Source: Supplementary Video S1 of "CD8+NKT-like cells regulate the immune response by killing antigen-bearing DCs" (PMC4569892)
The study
The authors characterise CD8+ NKT-like cells, T cells that carry NK markers and do not depend on CD1d, and test how they affect dendritic cells (DCs) and T-cell responses, using cells from mice immunised with DCs.

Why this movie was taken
It follows live contact between the two cell types in culture. The DCs (green, label "DC") are mature, LPS-stimulated, bone-marrow-derived cells expressing GFP, which also serves as their endogenous antigen. The CD8+ NKT-like cells (label "NKT") come from mice immunised with GFP-DCs; they are labelled with LysoTracker Red, which stains lysosomes/granules, so red does not outline the whole cell. Single panel, live-cell confocal microscopy, 60x oil lens. The printed clock runs from 0:00:13 to 5:22:14 (h:min:s), about 1 min per frame over 323 frames. Scale bar 10 µm. The cell ratio for this movie is not stated.

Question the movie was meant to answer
How do the NKT-like cells and the DCs behave when cultured together, and does either cell type change in shape, position or fluorescence, and when?

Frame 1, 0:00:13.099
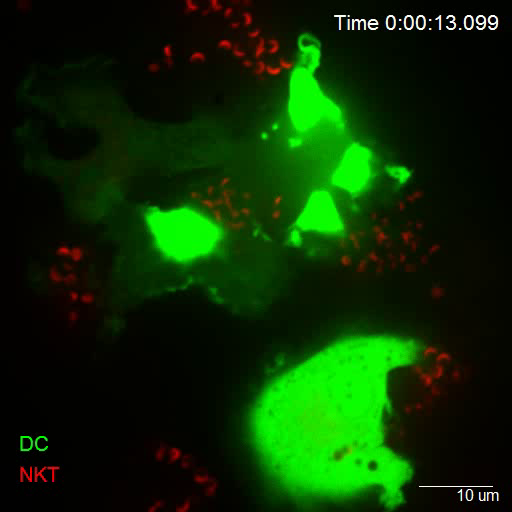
Mature dendritic cells present antigen on MHC molecules along with costimulatory signals, and T cells crawl over them, stopping where their receptors engage. Here the DCs make GFP as their own antigen, and the CD8+ NKT-like cells come from mice primed against GFP-DCs, so some may recognise it. In other cytotoxic lymphocytes, recognition draws lytic granules, which are acidic secretory lysosomes, to the contact, where they release perforin and granzymes. The co-culture tests whether contact leads to scanning, stable conjugates, DC activation or DC death. A dying DC might round up, bleb, or lose cytosolic GFP as its membrane fails.

At the start, the DCs are already heterogeneous. One large DC, over 20 µm across, is filled with GFP except for small dark vacuoles, so its membrane is probably intact. Its edge curves around a pocket bordered by a cluster of LysoTracker-positive granules, suggesting an NKT-like cell pressed against it. Above it lie smaller, compact, very bright GFP bodies, some with fragments nearby, and dim, flattened GFP-positive areas. These may be slices through DC bodies, weakly expressing DCs or already damaged cells; one frame cannot tell. Other granule clusters lie beside these bodies or apart from them. Contact therefore seems established, but no response can be judged yet.

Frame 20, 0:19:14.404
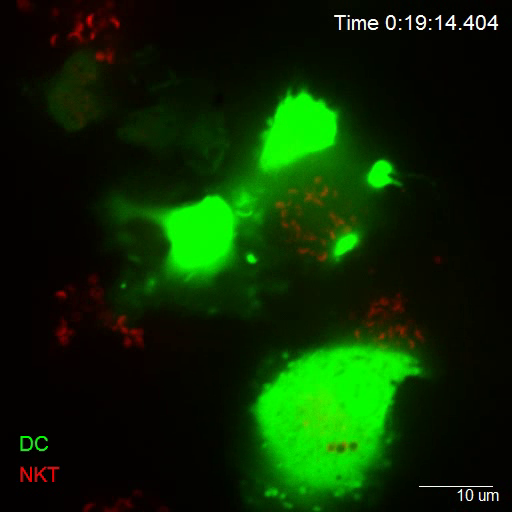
The NKT-like cells are scanning rather than locking on. Their LysoTracker-positive granule clusters travel as groups and change neighbours within minutes. By about 5-7 min the granules in the large DC's pocket slide past its lower pole and leave, as its lower lobe retracts and the pocket becomes shallower. From about 14-15 min another cluster, arriving from beside the compact GFP bodies, settles along the large DC's upper edge; it comes from the opposite side, so it is probably a different cell. Among the compact GFP bodies, granules repeatedly occupy the space between them but stay scattered, without the tight convergence expected of a lytic synapse.

The DCs also remodel. The upper body broadens abruptly between about 11 and 12 min and bears fine spikes, whereas the two bodies on the right shrink. Haze between them suggests they could be parts of one DC crossing the focal plane, so shrinkage need not mean damage. The large DC stays GFP-filled, arguing against membrane rupture; the small GFP-positive pieces along its lower margin could be retraction remnants, ruffles or early blebs.

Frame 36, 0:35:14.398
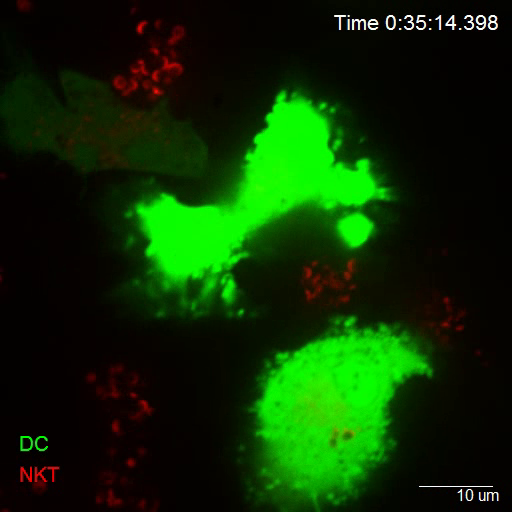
The GFP-DCs extend and spread while most NKT-like cells keep moving over them. The upper and left bright bodies join through a broad bridge by about 27-30 min, separate in this plane near 32 min, then reconnect. Both right-hand bodies enlarge again, one rejoining the upper mass. This supports one folded DC, or closely apposed DCs, crossing the focal plane, and argues that the earlier shrinkage was not damage. The dim GFP-positive areas become a broad, mobile sheet, so they probably belong to a live, weakly expressing DC. Its internal LysoTracker-positive puncta could be acidic vesicles that took up free dye.

Near 22 min, thin DC processes curve around the central granule cluster, consistent with close embrace. The cluster then slides out toward the large DC and becomes more compact, but does not converge on a contact. Another cluster visits the large DC's notch at 24-27 min and leaves. The cluster on the large DC's upper edge behaves differently: it shifts to the tip and lingers within about 1-2 µm, although it thins after 28 min. That DC grows more ruffled yet retains GFP, favouring active membrane remodelling over lysis.

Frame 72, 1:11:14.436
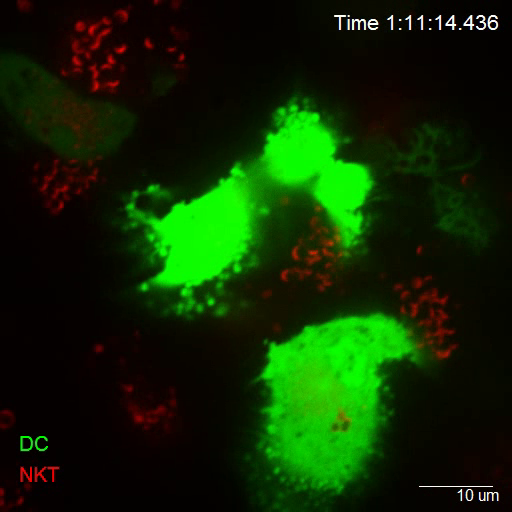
Two NKT-like cells are now in prolonged contact with DCs. The central cell's granules reach the lower right-hand GFP-DC body by about 41-48 min and stay close to it. By 71 min some line its inner edge. At the large DC's upper tip, where granules have lingered since about 15 min, the cluster fills out again from about 39 min and stays within roughly 1 µm of the membrane, far longer than the notch visits. Whether one cell occupied the tip throughout cannot be told from granules alone. Receptor engagement or adhesion could hold these cells, but most granules remain dispersed, so sustained contact has not produced clear lytic-granule convergence in this plane.

The right-hand DC bodies join, while their bridge to the left body repeatedly opens and closes, again fitting a folded DC crossing focus. From about 59 min, the upper body's margin carries rounder GFP-filled beads, which could be early blebs or cross-sectioned processes. The large DC narrows and smooths its upper edge but retains GFP. The weakly GFP-positive DC contracts from a sheet into a compact body with granule clusters nearby; shape change alone does not establish injury.

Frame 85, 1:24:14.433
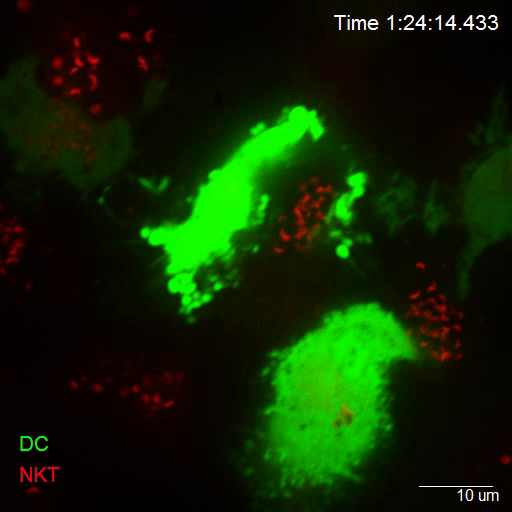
The folded GFP-DC wraps around the central NKT-like cell, then its enclosing arm breaks up. By about 75-79 min its three bodies form a continuous arch, the strongest evidence yet that they belong to one DC. The NKT-like cell's granules spread along the inside of the arch. From 79 min the arm beside it thins and becomes knobbly; by 82 min it is beaded, and by 84 min only separate GFP-filled pieces remain in this plane, while the upper body has narrowed to a strip. Larger round beads also form at the DC's far end, making blebbing from cortical contraction more likely, perhaps early injury. Retraction or a focal shift could contribute, and bright GFP argues against widespread leakage. The granules regroup but do not converge on one contact.

The large DC keeps its GFP and shape despite the NKT-like cell still at its tip, so prolonged contact alone does not cause this change. Another weakly GFP-positive DC arrives behind a ruffled sheet, while the granule cluster below the first weakly positive DC moves away.

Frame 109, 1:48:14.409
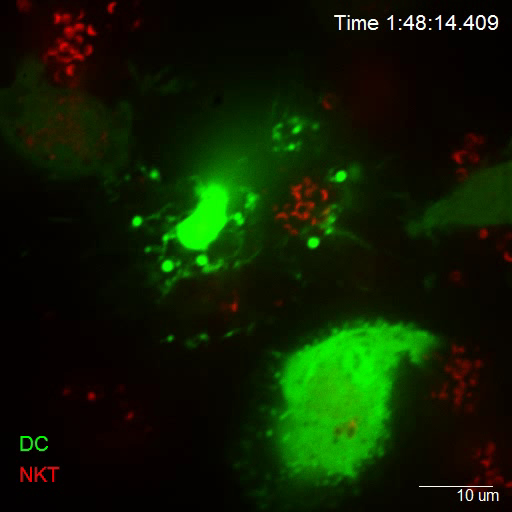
The folded GFP-DC is losing its spread shape and rounding up beside the central NKT-like cell. Its upper strip leaves this plane by about 88 min, the body shrinks until roughly 96 min, then persists as a compact, smooth-edged mass. Thin, beaded strands and round GFP-filled droplets mark its former footprint, as expected of retraction fibres left when adhesions release and cortical actomyosin contracts. Diffuse GFP between body and upper tip suggests much of the cell has lifted above focus, so lost area is not lost volume. Sustained collapse makes injury, possibly early apoptosis, more likely than ordinary remodelling, but the bright GFP argues against lysis.

The central NKT-like cell stays among the remnants, its granules still dispersed. The large DC instead extends its tip into a hook toward its NKT-like neighbour and keeps its GFP. The right-hand, weakly GFP-positive DC sends a ruffled veil toward the central contact by about 92-100 min, then withdraws it, showing active exploratory motility nearby.

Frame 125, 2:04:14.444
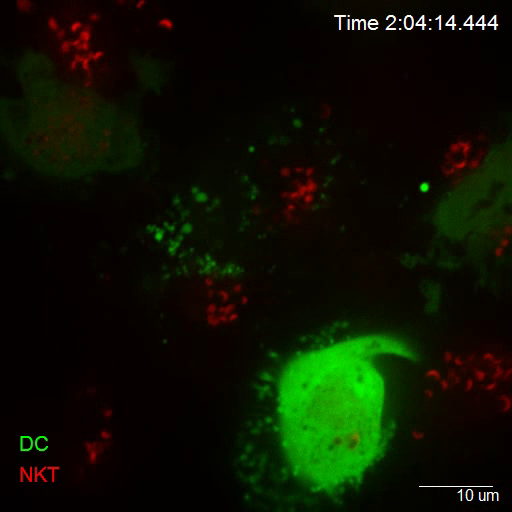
The folded DC lyses, after about 40 minutes of collapse. Its compact body broadens from 1:56 to 2:00 and turns lumpy at 2:01. At 2:02 a smooth, round bleb about 7 µm across balloons from its upper end while GFP dims through the whole cell, though the large DC's brightness does not change. By 2:03 only a faint haze and small GFP-positive remnants remain. Ballooning and emptying in place, within about two minutes, fit membrane rupture releasing soluble GFP better than detachment or a focal shift; sealed fragments keep theirs. Vesicles around the collapsed body had behaved similarly, some swelling to 3-4 µm near 1:56-1:58 and then disappearing.

A second NKT-like cell's granules assemble below the DC's lower margin, sparse at first and compact by about 1:56, and the central cell's remain nearby. Neither cluster clearly polarises toward the DC beforehand, so killing by either is plausible but unproven.

The large DC's NKT-like neighbour disengages: its granules slide off the hook at 1:57-2:00, a last pair touching the tip at 1:58. That DC then smooths, thins its hook and leaves GFP-positive fragments along its retracting margin. It keeps its GFP, so this could be remodelling or early injury. The right-hand, weakly GFP-positive DC extends and then breaks or withdraws another veil.

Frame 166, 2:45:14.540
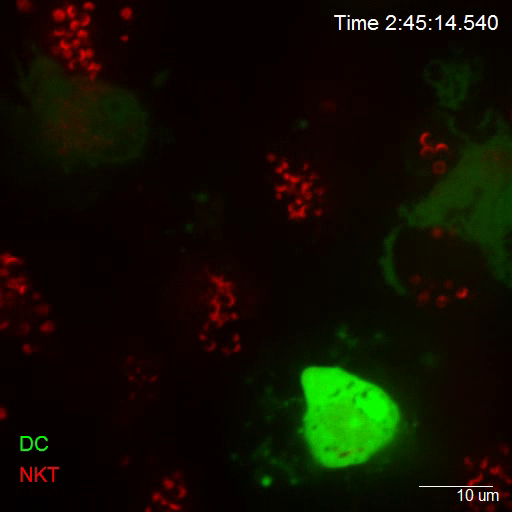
The large GFP-DC now begins a collapse resembling the folded DC's. Its hook frays from about 2:11, sheds its tip by 2:31, then retracts as the body shrinks and smooths, leaving GFP-filled droplets. At 2:35 a bleb buds from its upper margin and by 2:36-2:40 it is a 5 µm sphere on a narrow neck, as when cortical pressure pushes membrane off weakened actin. The neck reopens from 2:41 and the bleb sinks back into the body as a blunt corner by 2:45, so the cell resorbs it and its cortex can still contract. Concentrated GFP argues against rupture so far; early apoptosis is now more likely than remodelling, but not established.

The NKT-like neighbour has already left the hook, and through the collapse granules mostly lie 4-10 µm from this DC, apart from one or two that briefly approach its lower flank near 2:18. A delayed effect of the earlier long contact is possible, but so is independent stress. The lysed folded DC's remnants fade, while two NKT granule groups stay almost stationary beside them.

The right-hand weakly GFP-positive DC instead spreads and, from 2:31, curves an arm around another NKT-like cell. DC fate therefore differs within this culture.

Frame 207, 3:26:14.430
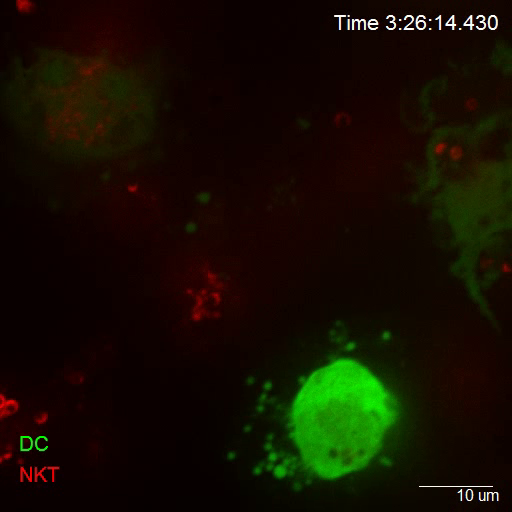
The large GFP-DC is completing its rounding-up while its membrane still holds GFP. The blunt corner left after its collapse is absorbed gradually, mostly by 3:12, and by 3:26 the body is a smooth oval, slightly broader in this plane. Cortical tension after adhesion loss could produce this shape; the broadening could be early swelling or settling. Its former footprint now carries discrete round droplets, suggesting that retraction remnants have sealed into vesicles that keep their GFP. The DC is probably injured, but not visibly lysed.

No NKT granule cluster touches it here, although unlabelled membrane could. Rounding therefore continues without visible granule engagement, compatible with a delayed effect or independent stress. The upper central granules leave this plane by about 3:06; the lower group remains among the folded DC's remnants.

The right-hand weakly GFP-positive DC loses its curved arm by 3:06, then extends new ruffles around a few granules and a long tail. It stays motile, and the left weakly positive DC stays spread.

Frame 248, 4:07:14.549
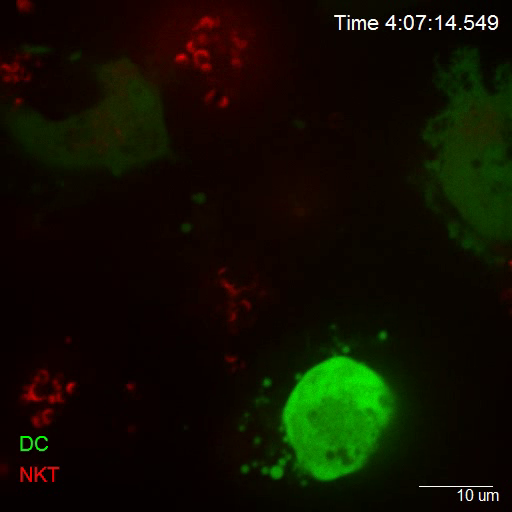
The large GFP-DC has settled into a stalled, rounded state while several NKT-like cells and the weakly GFP-positive DCs keep moving. For 41 minutes its oval body, internal vacuoles and bright GFP barely change, so an intact membrane still holds the protein; some shed droplets fade or leave. An NKT-like cell's granules approach its debris-strewn side from 3:45, come within about 4 µm at 3:55 and leave the plane by 3:57. This visit of about ten minutes shows neither granule convergence nor an immediate DC response; in tumour cultures and in vivo, brief cytotoxic T-cell contacts are mostly non-lethal alone but can add up [PMC8410835].

The left weakly positive DC curves into a crescent by 3:53 and keeps it. The GFP-free hollow probably holds a cell whose unlabelled body fills it, since granules lie along its outer side by 4:07. The right DC contracts by 3:34-3:40, then respreads with ruffles while an NKT-like cell's granules pass along its flank to beneath it, so its contraction was reversible.

Above, granules arrive by 3:43-3:46 and span nearly 20 µm at 3:53, probably more than one NKT-like cell, before one compact group remains. Many are rings or crescents 1-2 µm across, suggesting swollen acidic vesicles; none converge on a DC.

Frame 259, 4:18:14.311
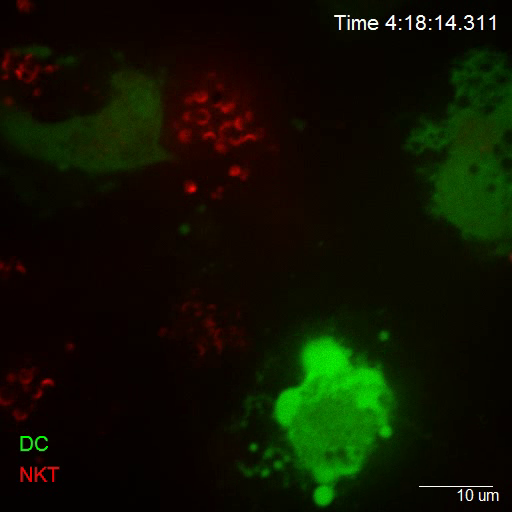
The large GFP-DC abruptly switches from stalled rounding to vigorous blebbing, and its cytosol probably starts to leak as it does so. Its outline stays smooth through 4:14. By 4:16 GFP-filled blebs bulge from several sides, and by 4:18 the top one is about 6 µm across while a round one, 2-3 µm wide, hangs from the opposite pole. The upper-right bleb seen at 4:16-4:17 has largely subsided by 4:18, so the protrusions are dynamic. In apoptotic cells, caspase-cleaved ROCK1 drives such contraction and blebbing [PMC8087448], and a similar process may act here. Yet GFP in this plane falls, relative to the other DCs, by about a tenth at 4:17 and a third at 4:18. Some of that could be blebs leaving focus, but early membrane failure is likely, so a lytic death is as plausible as apoptosis. The nearest clear NKT granules remain dispersed about 9 µm away, so a delayed hit or independent stress both remain possible.

Meanwhile, the upper NKT group slides along the left weakly GFP-positive DC, abutting its flank by 4:11-4:14 before a small gap reopens. Its granules do not converge there, and that DC keeps its crescent. The right DC withdraws its ruffles, then extends a lacy veil, so blebbing is not culture-wide.

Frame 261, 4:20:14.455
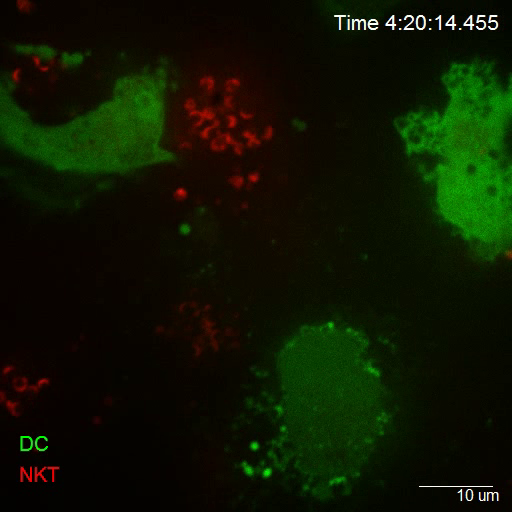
The large GFP-DC lyses, about four minutes after vigorous blebbing began. By 4:19 its upper bleb has ballooned to roughly 8 µm, the side bleb has flattened into the body and, measured against the other DCs, only about a third of its GFP is left. Two small round blebs at its margin stay bright at that moment, so they had probably pinched off and sealed. By 4:20 about a tenth remains, as a broad, faint, nearly uniform ghost in the same place. Focal drift or detachment cannot easily explain this, so membrane rupture probably let soluble GFP escape, and the blebs collapsed or merged as the cell swelled. Bright specks around its rim are probably sealed vesicles that kept their GFP. The other DCs appear more than twice as bright together, through display rescaling once the brightest cell is lost, not new GFP.

The combination of ballooning and leakage over a few minutes makes lytic death, such as pyroptosis or necroptosis, or rapid secondary necrosis, as plausible as simple apoptosis. In pyroptotic macrophages, pores form and movement stops minutes before overt lysis [PMC5682879]. The nearest NKT granules stay dispersed and outside the ghost, so no final lytic strike is visible. The weakly GFP-positive DCs remain intact, one still extending its lacy veil.

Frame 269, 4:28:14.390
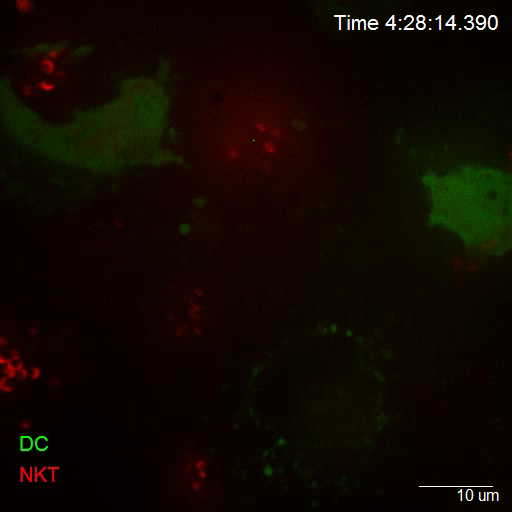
The large GFP-DC finishes emptying, confirming lysis. Most remaining cytosolic GFP is gone by 4:21, and by 4:23 only a faint, off-centre disc remains inside a rim of bright vesicles. The disc could be the nucleus still holding some GFP, or residual cell body. The rim stays in place, so the corpse has not simply floated away. A small NKT granule group appears near it from 4:23, after rupture, so it cannot explain the death.

The right-hand weakly GFP-positive DC rapidly withdraws its upper lobe and lacy veil between 4:21 and 4:24, leaving thin strands and a compact, concave-edged body. Granules lie along its lower margin, but this cell has contracted and respread before, so injury is not established. GFP dims in all DCs together at 4:28, so this is probably an imaging change, not leakage.

The upper NKT cells shift away from the left DC, which keeps its crescent. Their sharp granules dwindle into haze, more likely from moving out of focus than degranulating.

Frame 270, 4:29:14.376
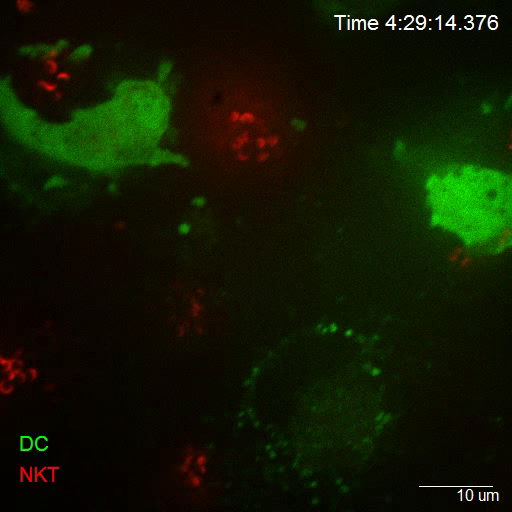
The surviving GFP-DCs still hold their cytosolic GFP. Both weakly positive cells regain brightness within one minute, together with the background and the dead DC's vesicles. Cells cannot resynthesise that much GFP so fast, so this supports reading the previous dimming as an imaging change rather than leakage.

The right DC stays compact, but its upper margin becomes scalloped with small knobs and its pointed corner blunts. Short ruffles or retraction-fibre bases could produce this edge; early blebbing is possible, but no large bleb has formed. Diffuse GFP above it suggests that part of the cell lies out of focus. A few NKT granules remain at its lower margin without converging.

The upper NKT granules return as about nine sharp bodies, supporting a focal shift over degranulation. Granules in the left DC's hollow rearrange slightly, while its crescent holds. The lysed DC keeps its vesicle rim and faint, grainy disc about 11 µm wide, a corpse still attached.

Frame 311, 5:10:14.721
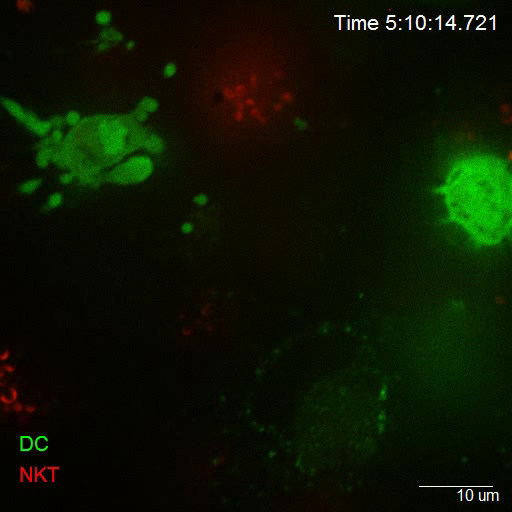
The left weakly GFP-positive DC is now collapsing and blebbing, the third to do so. Its crescent holds through 4:43, small beads edge it by 4:50-4:56, and by 5:03 knobs cover its margin. From about 5:05 these are joined by smooth, round GFP-filled blebs 2-4 µm wide that change place from minute to minute, and by 5:10 the cell is a compact body with retraction remnants and a smooth lobe nearly 7 µm long. Adhesion loss with cortical contraction, probably early death, fits this better than remodelling. Retained GFP argues against lysis.

NKT granules in its hollow dwindle by 4:50 and are almost gone by 4:56, as beading spreads. Prolonged contact thus again precedes collapse, without visible convergence, so a delayed hit remains possible but unproven.

The right DC ruffles, then rounds to a smoother body with few spikes, after granules lingered at its upper margin from 4:43 to 5:03; it has recovered from contraction before. Beside the lysed DC, diffuse GFP gathers from about 4:45, and thin bright folds dip into the plane at 4:47, 4:52, 4:56 and 5:03. These are probably ruffles of another DC lying above, so motile DCs still approach the corpse. The upper NKT granules blur, then return, again favouring focal movement over degranulation. The lysed DC's vesicle rim fades.

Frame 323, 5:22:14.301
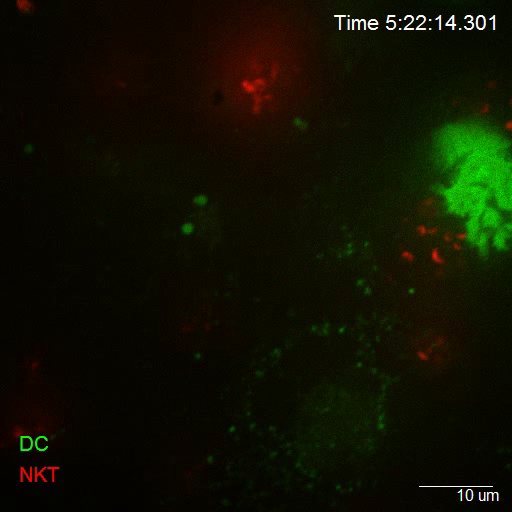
The left weakly GFP-positive DC runs from collapse to lysis, the same blebbing-then-emptying sequence as the large DC, though its blebbing has lasted longer, about 15 minutes. By 5:12 a GFP-rich lobe bulges on one side, then smooth round blebs enlarge around the body until 5:18, as expected when cortical pressure strips membrane from weakened actin. At 5:19 the body and most of its blebs fade together in place, losing more than half their GFP in one minute, while a few detached beads stay bright. By 5:20 only a faint disc and a few vesicles remain, with about 5% of the signal, and by 5:21 the disc is gone. Stationary GFP droplets nearby keep their brightness, ruling out a display change or general focal shift. Fading in place fits rupture rather than detachment, although no lasting vesicle rim marks this corpse.

The upper NKT granules tighten into a compact group but lie about 6-9 µm from the dying DC and do not move toward it, so no lytic strike is shown.

The right DC keeps its GFP but becomes coarsely lobed as NKT granules arrive beneath it from 5:16. That could be ruffling or early injury; the movie ends too soon to tell.

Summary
Mature GFP-DCs present antigen to CD8+ NKT-like cells, which could kill them through granules, death ligands or cytokines. Most NKT-like cells first scan and move on, but granules linger at the large DC's upper edge and tip from about 0:15 to 1:57, and others stay beside the folded DC from about 0:41. The folded DC frays from 1:19, rounds up by 1:48, balloons at 2:02 and has emptied by 2:03. The large DC collapses between 2:11 and 2:45, resorbing one bleb, and stays rounded with its GFP until 4:14. It blebs from 4:16, loses about a third of its GFP by 4:18 and nine-tenths by 4:20, leaving a ghost rimmed with vesicles, as expected after membrane rupture. The left weakly GFP-positive DC beads from 4:50, blebs from about 5:05, fades in place at 5:19 and is nearly empty by 5:20. The right one repeatedly contracts and respreads, and still holds its GFP at the end. Many NKT granule groups stay mobile, but two remain almost stationary beside the folded DC's remains, one for about an hour after lysis and one for about three hours. None clearly converges on a DC.

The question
The movie answers this partly. It shows changing contacts and sequential DC death: fraying at 1:24, rounding at 3:26, emptying at 2:03, 4:20 and 5:20. Three of the four DCs followed lose their GFP in place after ballooning or blebbing, as in lysis. NKT-like cells move, regroup or arrest; dwindling granules usually fit focal movement. Brightness cannot be compared freely between frames because the display rescales: all DCs more than double near 4:20 and dip at 4:28. No consistent LysoTracker change is established. Contact precedes each collapse, and related work reports that CD8+ NKT-like cells kill antigen-bearing DCs [PMC6682577]. But granules had left the large DC before its collapse and the left DC's hollow before its rupture, and the surviving right DC was also contacted. Without DC-only, unprimed or non-antigen controls, or a death marker, cause and mechanism remain unproven here.

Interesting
1. All three DCs first lose adhesion and round up, then lyse within minutes, but the delay differs: about 40 min for the folded DC, 2 h for the large one and 30 min for the left one. Injury and lysis may be separate steps. Death and lysis are separable in pyroptotic macrophages [PMC5682879], and T-cell perforin drives inflammasome activation and death in bone-marrow DCs, although that death did not need NLRP3 [PMC5458103]. Confidence in the timing is high, in the pathway low. Test with caspase-3 and annexin V reporters, propidium iodide, perforin-deficient NKT-like cells, and gasdermin- or MLKL-deficient DCs.

2. The two brightest DCs are lost first, a weakly GFP-positive DC later, and another survives. Antigen load, cumulative contacts (brief hits add up in tumour cells [PMC8410835]), maturation or phototoxicity could set susceptibility. Confidence is low, with four cells. Test DCs sorted by GFP level, with and without NKT-like cells, plus antigen-negative DCs.

3. Many LysoTracker-positive granules are rings or crescents 1-2 µm across and stay dispersed during contact. They may be swollen acidic vesicles, dye-stressed lysosomes or lytic granules with excluded cores. The shape is clear; its meaning is uncertain. Test with LAMP1, perforin and granzyme B labelling, electron microscopy, CD107a exposure and lower dye doses.

